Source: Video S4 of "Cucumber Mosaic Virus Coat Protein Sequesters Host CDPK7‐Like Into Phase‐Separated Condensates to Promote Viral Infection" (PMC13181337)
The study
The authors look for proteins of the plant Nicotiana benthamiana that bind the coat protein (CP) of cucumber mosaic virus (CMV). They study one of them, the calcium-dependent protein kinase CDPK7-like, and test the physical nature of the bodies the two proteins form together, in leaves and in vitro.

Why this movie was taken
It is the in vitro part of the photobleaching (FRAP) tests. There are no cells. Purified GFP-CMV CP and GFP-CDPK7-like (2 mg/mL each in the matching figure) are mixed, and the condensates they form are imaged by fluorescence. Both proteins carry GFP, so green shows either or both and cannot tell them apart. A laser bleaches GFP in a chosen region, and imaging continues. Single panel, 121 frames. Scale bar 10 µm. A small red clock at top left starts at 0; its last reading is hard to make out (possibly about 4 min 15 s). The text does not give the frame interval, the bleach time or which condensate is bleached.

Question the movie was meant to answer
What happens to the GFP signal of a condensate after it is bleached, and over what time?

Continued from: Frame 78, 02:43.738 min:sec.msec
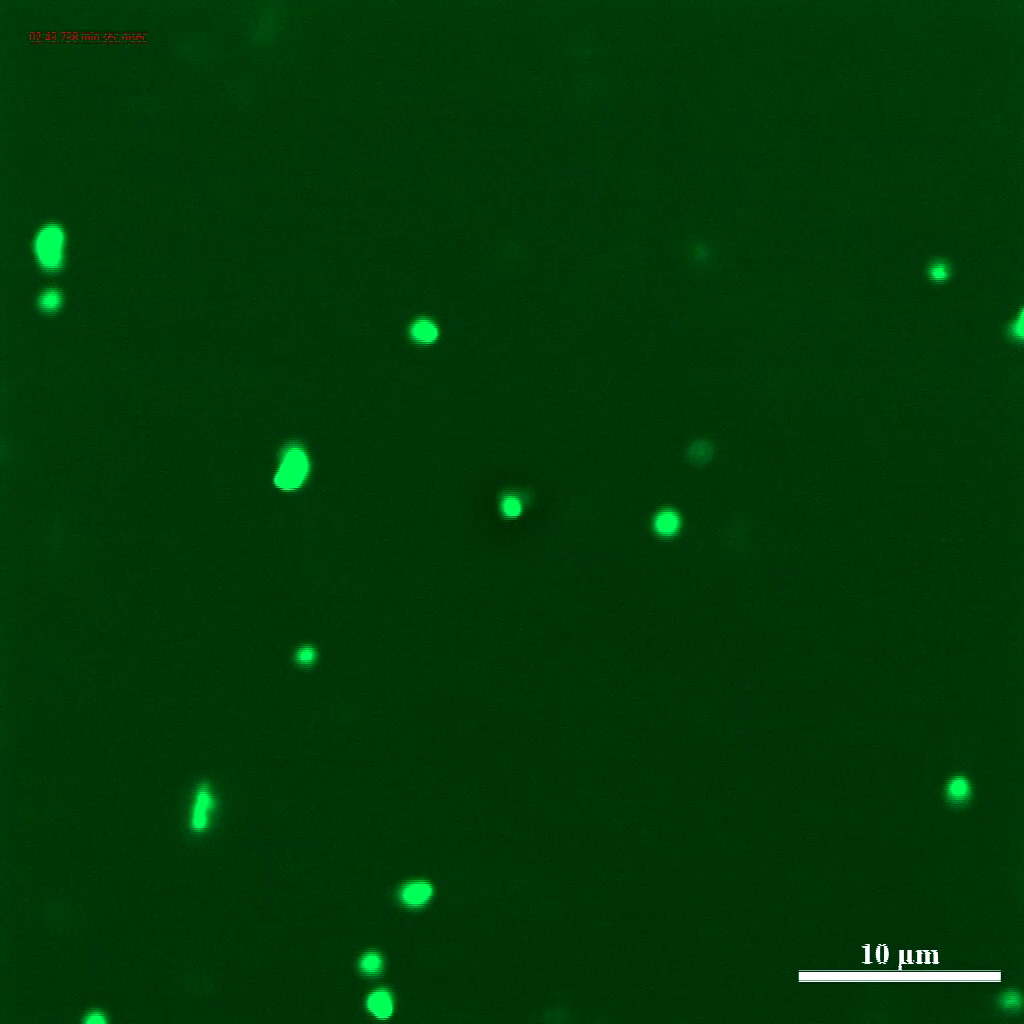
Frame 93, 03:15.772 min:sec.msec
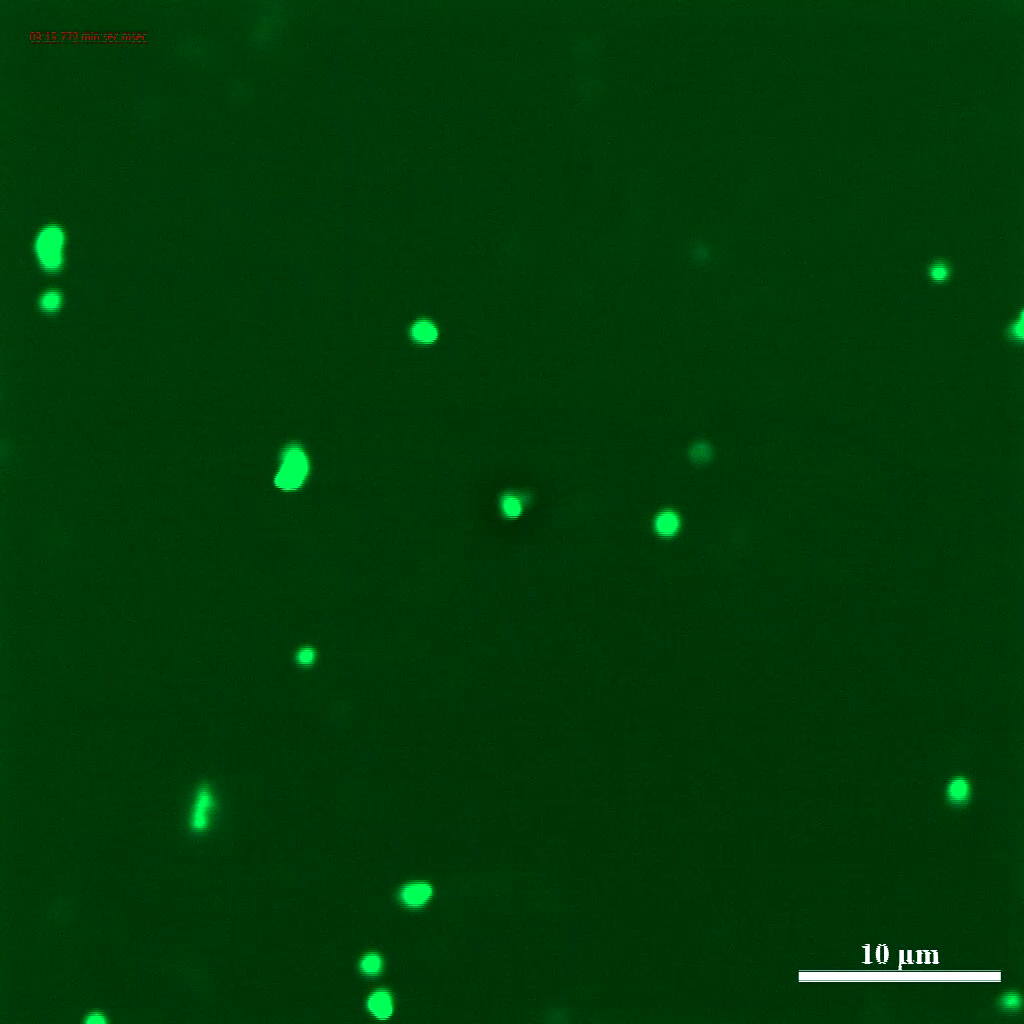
The bleached condensate is still on its plateau, so very little net exchange with the solution is visible more than two minutes after the early rise slowed. Its bright part remains about 1 µm wide and slightly elongated. The glow beside it is marginally clearer, but unbleached small bodies are still tightening and a pale disc is brightening, so focus drift is enough to explain that. Most of the protein is probably held in long-lived contacts, although a small unbleached reserve outside would also limit recovery, and the saturated core could hide slow gains.

The dark halo has not filled in, which again fits background protein stuck to the glass rather than dissolved and free to move.

The lobed, elongated body has become slightly dimmer and narrower while others sharpen. It probably sits at a different depth and is leaving focus, rather than losing protein. It has still not rounded up after more than three minutes, consistent with slow relaxation or surface attachment.

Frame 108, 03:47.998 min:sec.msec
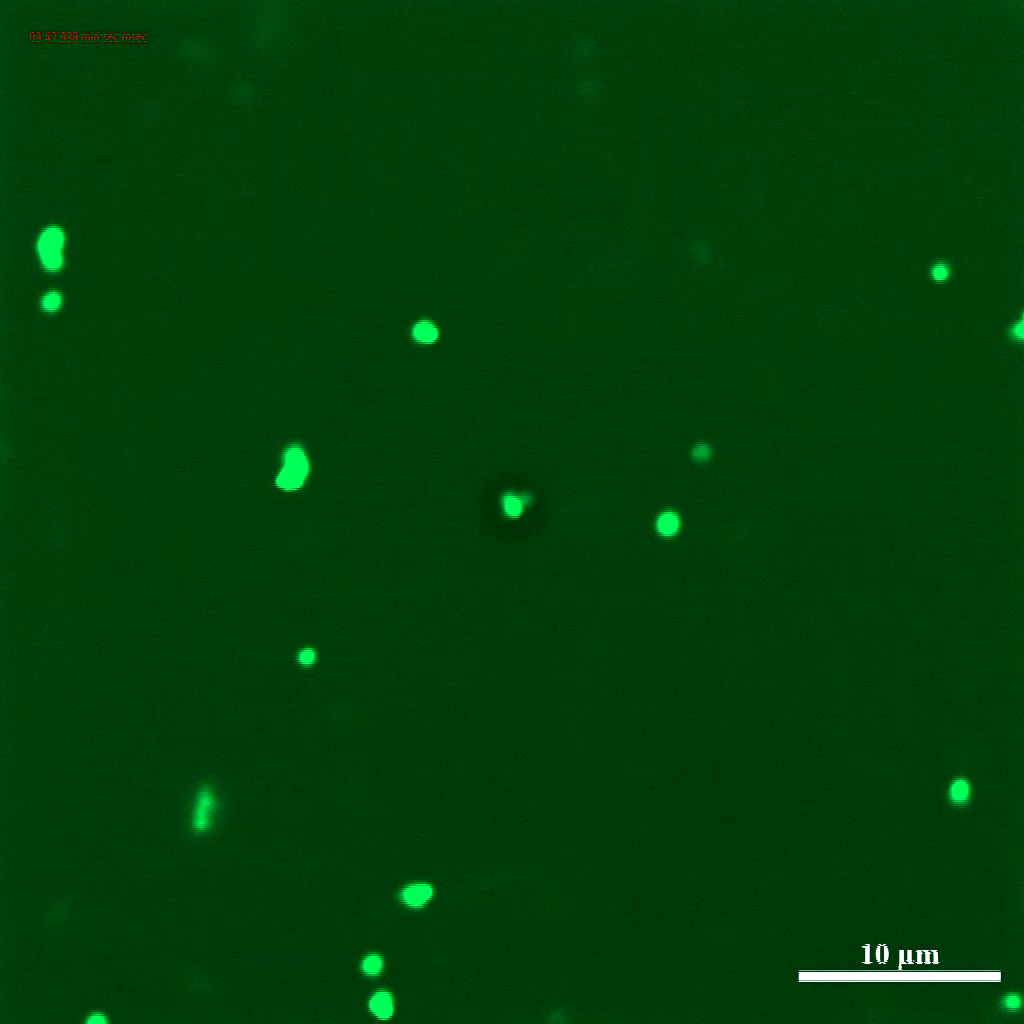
The bleached condensate is still on its plateau, now more than three minutes after its early partial recovery, so net exchange with the solution remains too small to see. Its bright core is still about 1 µm wide. The glow beside it now looks like a small separate lobe, but the nearby pale disc has also tightened and brightened without being bleached, so focus drift explains this without new protein entering. The lobe could be a recovering part of the original body or a smaller one stuck to it.

The surrounding background has brightened by about 8%, and the dark halo has brightened with it, so close to the body it stays about 8% below its surroundings, while its outer edge has become narrower and sharper. If the focus is drifting toward the glass, an adsorbed protein layer with a bleached patch would look like this, further supporting slow or no movement within that layer.

The lobed, elongated body keeps dimming as it leaves focus. Two brighter kidney-shaped condensates also keep their indented outlines, so slow relaxation or surface attachment is not peculiar to one body.

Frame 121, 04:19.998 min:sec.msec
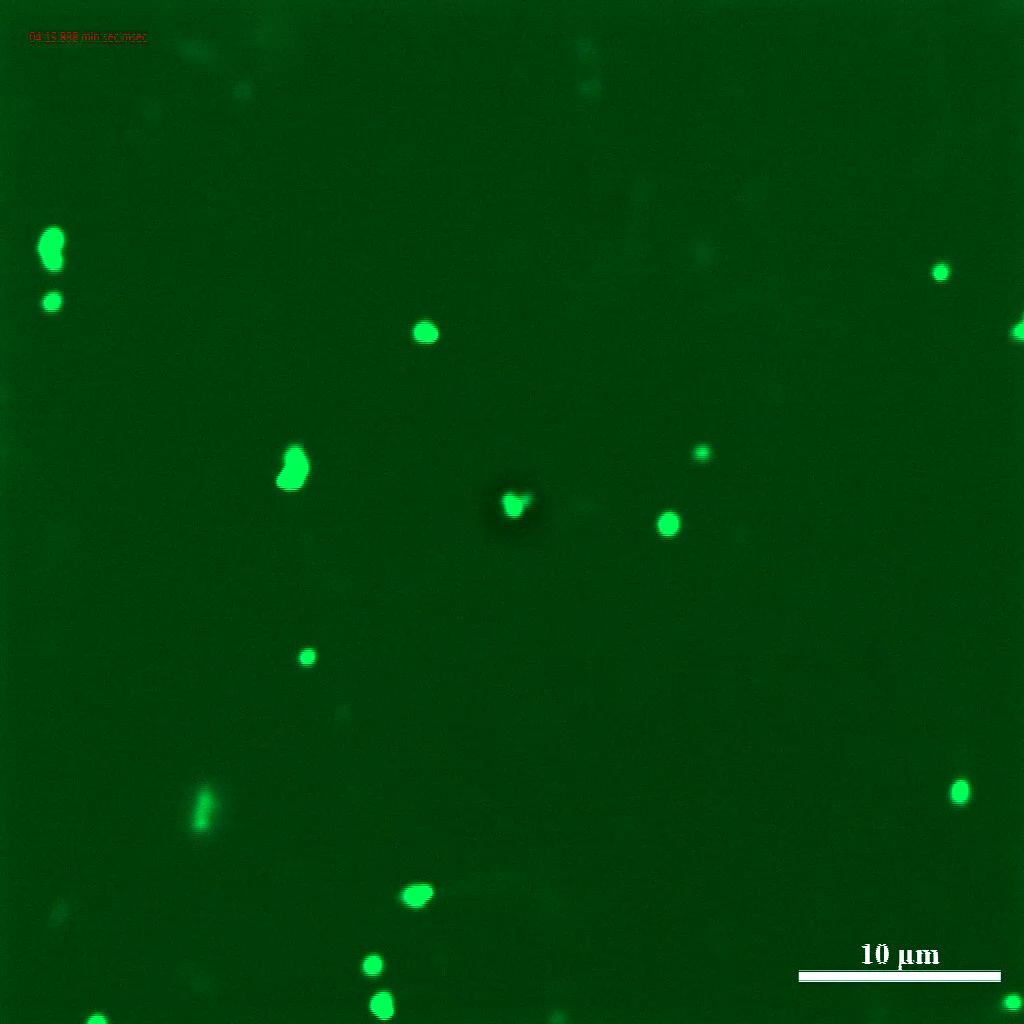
The bleached condensate ends the recording only partly recovered. More than four minutes in, its saturated core is still about 1 µm wide, against nearly 2 µm for the original disc. The lobe beside the core is slightly brighter and better joined to it. Because the lobe is not saturated, it is where slow entry of unbleached protein would show best, and it has gained gradually over several intervals. The unbleached pale disc nearby has also kept tightening and brightening, so focus drift remains sufficient, but I was too firm in calling this a flat plateau: a slow exchange component is possible.

The dark halo has not filled, and the kidney-shaped and elongated bodies have not rounded up. Together these fit a small, fast-exchanging pool within a mostly slow, very viscous or gel-like phase. Surface attachment and a scarce unbleached reserve remain alternatives, and shared GFP leaves unknown whether coat protein or kinase returned.

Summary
Purified CMV coat protein and CDPK7-like form dense bodies without cells, probably through many weak contacts; the movie tests how freely protein moves into one. Until about 4 s all bodies kept their GFP signal. By about 7 s the laser had darkened the central body to a small remnant, its unsaturated rim falling to roughly 8% of its former signal, while its neighbours stayed bright. A dark halo around it shows that the whole body and a margin were bleached. By 35 s the body's total signal had risen about 40% above its low point, giving a bright core about 1 µm wide against nearly 2 µm before, but the rim regained only about 13% of its former level. The core then hardly changed to 4 min 16 s, although a weak glow beside it strengthened slowly and became a distinct lobe. Unbleached bodies tightened and brightened over the same period, so focus drift probably explains much of the late change. At most a small pool of protein seems to exchange quickly, while most is held in longer-lived contacts or lacks an unbleached supply. No body visibly fused or rounded up. Several that looked oval at first proved indented by 3 min 16 s, probably as focus improved, so early roundness was weak evidence for liquid behaviour.

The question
The bleached condensate regains a small part of its GFP signal, mostly within about 35 s, then changes little through 4 min 16 s. The movie answers this partly. The frames from about 7 s to 34.859 s show the rapid phase; the 1:07 to 3:16 frames show the near-plateau; and the last frame shows the core with a brighter lobe. Stable neighbours rule out general fading as the cause of the loss. The rim suggests that only about 5% of the lost signal came back by 35 s, but saturation of the core and focus drift prevent a reliable recovered fraction or half-time. Only one body was bleached, and wholly, so the test mainly concerns exchange with solution; in other condensates this can be slow even when internal mixing is fast (PMC9758202). Spontaneous GFP recovery, which takes seconds in other systems (PMC4169462), could supply some of the early rise. In the study's leaf movie a bleached condensate kept brightening for about five minutes, with some focus or position change, so slow exchange in vitro need not hold in cells. Shared GFP hides which protein returned.

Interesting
1. The dark halo appears with the bleach, fills partly over about the first minute and a half, then shows more strongly, with a sharper edge, as the background brightens. It could be a bleached patch in a slow protein layer stuck to the glass, coming into focus; that layer would deplete the mobile reserve. The halo and the body recover early over similar times, which also fits GFP leaving a dark state. Confidence is moderate. Bleaching empty background at several depths, on bare and passivated glass, and bleaching fixed condensates would separate these.

2. The late lobe lies on the same side as a paler part of the body before bleaching. It may be a second, attached body that was bleached and is regaining signal, or one merely coming into focus. Confidence is low. Unsaturated z-stacks with focus lock, and bleaching only half of a body, would separate exchange, internal mixing and drift.

3. Kidney-shaped and elongated bodies persist for minutes, perhaps as gel-like clusters that stick without fusing. Confidence is low to moderate, because surface attachment could also hold them. Fusion could be timed with optical tweezers, varying protein age, salt and calcium. Different fluorophores on coat protein and kinase would show whether one forms the slow network.

